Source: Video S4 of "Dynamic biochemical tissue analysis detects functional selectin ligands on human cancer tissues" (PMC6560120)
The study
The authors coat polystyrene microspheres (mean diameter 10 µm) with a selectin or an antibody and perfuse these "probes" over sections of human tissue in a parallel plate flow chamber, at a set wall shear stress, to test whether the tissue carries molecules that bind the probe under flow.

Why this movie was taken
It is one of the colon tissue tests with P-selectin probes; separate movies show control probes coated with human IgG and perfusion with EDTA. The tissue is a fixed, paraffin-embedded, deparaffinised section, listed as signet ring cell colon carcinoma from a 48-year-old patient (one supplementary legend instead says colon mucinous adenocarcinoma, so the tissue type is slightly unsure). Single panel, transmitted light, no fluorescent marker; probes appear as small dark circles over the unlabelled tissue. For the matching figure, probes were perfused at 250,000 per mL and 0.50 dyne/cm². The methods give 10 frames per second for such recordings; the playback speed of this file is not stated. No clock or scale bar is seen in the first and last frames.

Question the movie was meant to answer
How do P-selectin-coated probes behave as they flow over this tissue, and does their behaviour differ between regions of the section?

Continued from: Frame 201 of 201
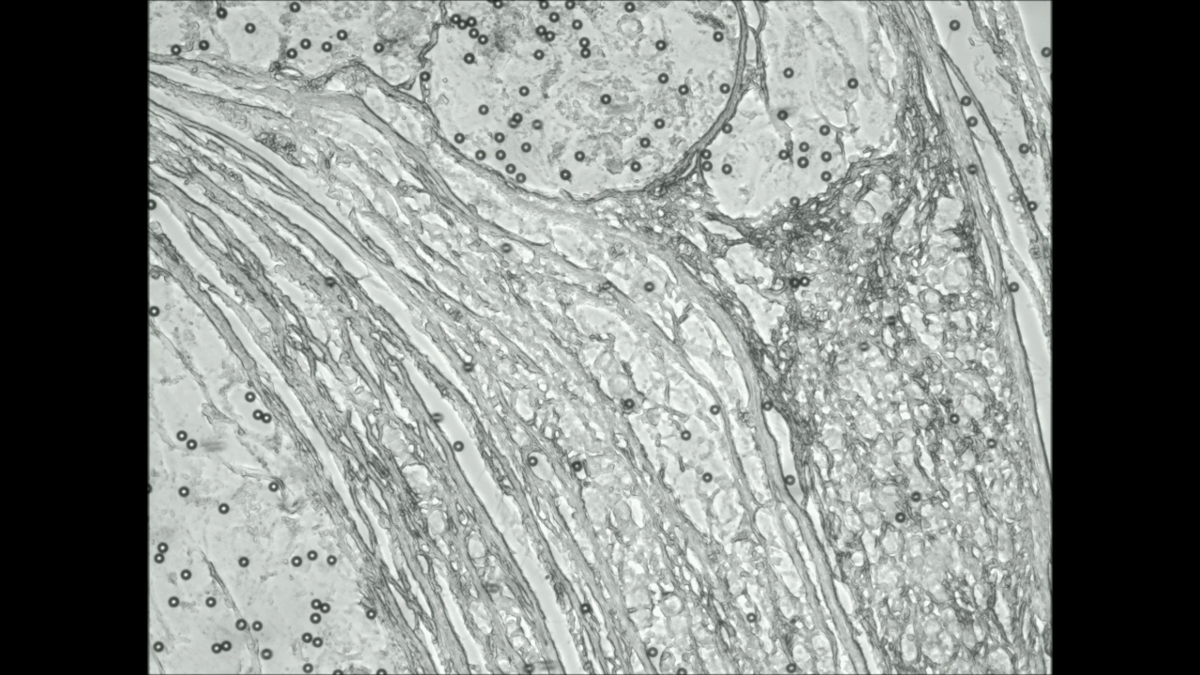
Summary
The fixed tissue is passive: each P-selectin probe's motion reflects the balance between fluid drag and contacts with preserved surface molecules. Elsewhere, P-selectin is known to bind sialylated, fucosylated glycans through short-lived, calcium-dependent bonds. Throughout the 201 frames (about 20 s if the file keeps 10 frames per second), passing probes travelled about four to five diameters per frame, while many in the putative mucin pools crept well below one.

Capture and release ran side by side from the first seconds. Arrivals braked in the pool beside the bands by frames 12–13 (about 1 s), in the large pool by frame 15, in the smaller pool and paler tissue by frames 21–23, and on the meshwork by frames 38–39 (4 s). The large pool released probes by frames 22–27 and the smaller pool by frames 45–55. Some freed probes were stopped again downstream (frames 45–61, 134–140, 146–155). The slow population rose slightly in the first 5 s, then stayed level, so capture and release roughly balanced. Probably, bonds formed and broke repeatedly under each slow probe.

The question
Probe behaviour clearly differs by region: slow creeping is commonest in the pools, whereas most probes pass over the bands and meshwork and only a sparse set stays there, some fixed and some creeping before they leave. Free probes move at the same speed over pools and stroma, so slower flow does not explain the creep. The contrast is not absolute: probes also slowed among the bands (frames 21, 50–61, 119–133, 157–177), and many crossed pools without capture. Rolling is mainly inferred, though one probe with an off-round core changed its tilt as it advanced (frames 95–102). This movie alone cannot show specificity. In the companion IgG movie of the same field, however, I found no creeping population and nearly empty pools, and in the EDTA movie most pool probes leave soon after 15 s. Together they support calcium-dependent P-selectin binding as the cause of the creep. The pools' identity as mucin still depends on staining.

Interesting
First, immobile probes differ in kind from creeping ones. At least five, several in open clefts or clear areas, occupy identical places in the IgG movie, so P-selectin does not explain them. Other fixed probes, absent from the IgG movie, survive EDTA, including one among the bands that crept during frames 1–25 and then stopped for good. I am confident of the immobility; firm nonspecific adhesion after contact is a likely cause. Recording the bare section before each perfusion would separate old beads from new.

Second, neighbours within one pool creep at different rates or hold, perhaps because ligand is patchy; bead-to-bead P-selectin density could also matter. I am confident of the variation, unsure of the cause. Mapping speed against sialyl-Lewis staining and varying coating density would separate these.

Third, newcomers often stop beside residents, spurs or septa, then leave (frames 64–74, 146–151, 168–169, 199–201), and collisions can free residents (probably at frames 94–98). Attached probes may slow local flow and aid tethering, or simply obstruct. My confidence is moderate. Lower probe concentrations and surface-height mapping would test this.

